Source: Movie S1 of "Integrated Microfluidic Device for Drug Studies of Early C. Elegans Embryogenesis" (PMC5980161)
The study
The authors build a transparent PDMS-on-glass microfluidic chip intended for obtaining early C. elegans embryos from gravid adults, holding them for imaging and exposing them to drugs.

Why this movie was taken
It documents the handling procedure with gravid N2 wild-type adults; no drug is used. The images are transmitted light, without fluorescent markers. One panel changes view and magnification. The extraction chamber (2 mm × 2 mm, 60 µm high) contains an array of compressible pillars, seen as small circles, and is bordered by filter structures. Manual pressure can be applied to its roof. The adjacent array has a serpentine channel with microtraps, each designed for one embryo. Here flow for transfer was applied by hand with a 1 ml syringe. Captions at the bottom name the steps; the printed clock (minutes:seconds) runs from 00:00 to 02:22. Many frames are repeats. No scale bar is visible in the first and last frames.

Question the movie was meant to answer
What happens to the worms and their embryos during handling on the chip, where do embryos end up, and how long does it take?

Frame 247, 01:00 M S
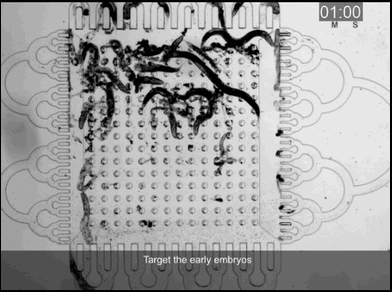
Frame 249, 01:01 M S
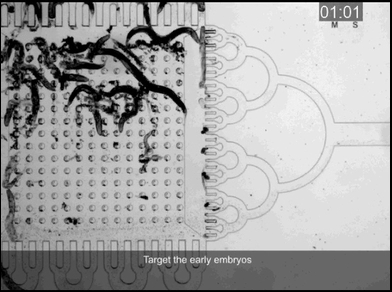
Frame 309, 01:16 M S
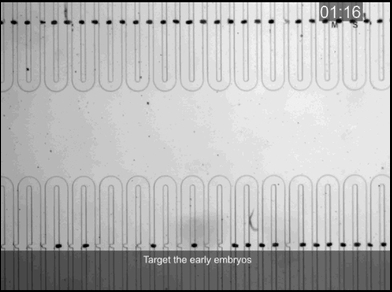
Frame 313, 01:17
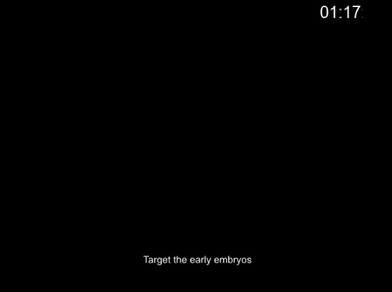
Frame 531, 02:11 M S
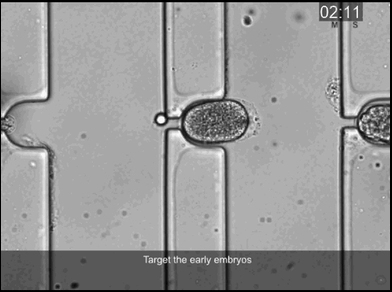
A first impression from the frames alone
About ten first-row traps that held an embryo are empty later, and each row has one embryo lying crosswise. Frames and notes: about 47 of 50 first-row traps are occupied at 01:04-01:16. The closer survey at 01:28-02:08 shows about ten of those empty. Loss falls around the blank interval and is not seen. Inference: a backward or surging hand-driven flow may unseat embryos, or damaged embryos may collapse and slip through the throat. The two differ in which embryos are lost: random or badly seated ones versus fragile ones, which would bias the surviving catch by age or shell quality.

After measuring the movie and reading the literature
Trapped worm embryos vanish between two survey passes
In one hand-pumped demonstration run, 11 of the 60 trapped worm embryos that could be checked twice were gone at the second look, at least one had become a pale remnant and two had turned sideways; what removed them was not filmed.

First, what could not be tested: nobody filmed the interval in which embryos were lost, flow was not logged, and no second movie contains that interval. The loss is seen; its cause is inferred.

The movie shows embryos pressed out of adult worms, carried by hand-driven flow into single-embryo traps, and inspected twice, at low power and then closer, with a blank between. Numbering the 50 first-row traps from both ends, and checking debris and remnants at 2, 7, 12, 14, 30 and 36, shows that both passes cover the same traps. Forty-seven held dark, embryo-sized bodies at first; ten are later gone: 8, 13, 15, 17, 18, 19, 21, 23, 36 and 40. In the second row one of 13 was lost. Together that is 11 of 60, or 18%. Known remnants were clearly lighter in the first pass, so the lost bodies were not faint leftovers.

Two further changes belong to the same interval. Trap 3 went from a dark body to a pale remnant, and 24 and 28 possibly did. The two crosswise embryos, row-1 trap 47 and row-2 trap 6, had been lying lengthwise.

The best reading, at about 0.5, is a flow disturbance with some reversal. It fits two turned embryos, five clean empty pockets, and vacancies that were not refilled although the traps catch about 96% of arrivals. Against it, debris at 7, 14 and 36 stayed put, and displaced embryos should have been retrapped when forward flow resumed. Bursting through the throat, at about 0.3, also explains unfilled vacancies; residue lies in the throats of 15 and 23. The losses cannot be divided between the two. Early darkness does not mark the lost bodies (p=0.76), the rows do not differ (p=0.43), and shape matching is too weak beyond trap 16 to show whether embryos moved. Losses cluster in traps 13-23 (p about 0.01, post hoc), which neither reading predicts.

In Movie S3, 77-78 of 78 bodies stay about 8.5 h, and the same count registers hatching. That shows quiet retention only; it begins after handling, with vacancies present, so it does not blame hand flow.

The paper reports trapping and hatching rates, and hand flow for this movie, but no loss after trapping; Figure 2e looks like the earlier, fuller state. The nearest paper is this one, which reports trapping stress only for permeabilised embryos. What is new is one count in one run: a practical reason to count embryos again after handling.

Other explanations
1) Damaged embryos or oocytes burst and passed through the throat (about 0.3 as main cause; likely contributes). For: trap 3 became a pale remnant, 24 and 28 shell-like; residue in the throats of 15 and 23, diffuse debris at 8; explains unfilled vacancies. Against: five clean empties; two turned embryos; early darkness does not mark the lost, though stage and shell cannot be read at low power.
2) Forward surge squeezed intact embryos through or past the throats (about 0.1). Against: downstream vacancies not refilled.
3) Passes out of order, or refilling between them (about 0.07). Against: retained debris, and ghosts would have to be replaced by whole embryos in the same traps. The clip is edited, so true elapsed time is unknown.
4) Different traps, or early bodies were debris (<0.02): excluded by landmarks and by the lighter known remnants, except possibly at 36 where a strand overlaps.
5) Hatching (<0.01): the clock gap is seconds, and hatching takes about 800 min after fertilisation.

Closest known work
Nearest: PMC5980161 (source, opened). Same chip, capture rate, and trapping stress harming perm-1(RNAi) embryos. What is left as new: a count of wild-type bodies lost after capture in this one run.
PMC4423638 (opened by keyword): earlier C. elegans embryo array; trapping efficiency is traded against stress on eggs; the passage returned reports no loss.
PMC9943735 (opened by keyword): 20 uL/min flow suppressed growth of mutant embryos; passages returned do not describe unseating.
PMC8433184 (opened by keyword): embryo-phenotyping chip; dead embryos attributed to bleaching; passages returned do not describe trap loss.
PMC5603424 (opened by keyword): shell barrier complete by anaphase II; chitin-deficient zygotes are crushed; no chip.
PMC3173474 (opened by keyword): permeable embryos are fragile; no hydrodynamic traps.
PMC4872524 (abstract only): deliberate valve-controlled trapping and release of cells or particles.

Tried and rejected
Automatic frame registration failed because traps repeat; replaced by numbering from both ends plus landmarks. Matching embryo shape between passes: length r=0.91 and mass r=0.87 for traps 1-16 (n=8), but length 0.44 and mass 0.10 for 16-30 (n=7) and length 0.15, mass -0.08 for 31-50 (n=17); tilt alternates with trap parity, so it cannot identify embryos. First Movie S3 count locked on the frame border and was discarded, repeated on the right rows. Odd/even bias: none. Inlet-half excess: p=0.15; with three ghosts added p=0.02, post hoc. Movie S3 as a control for hand flow: withdrawn, since it starts after handling.

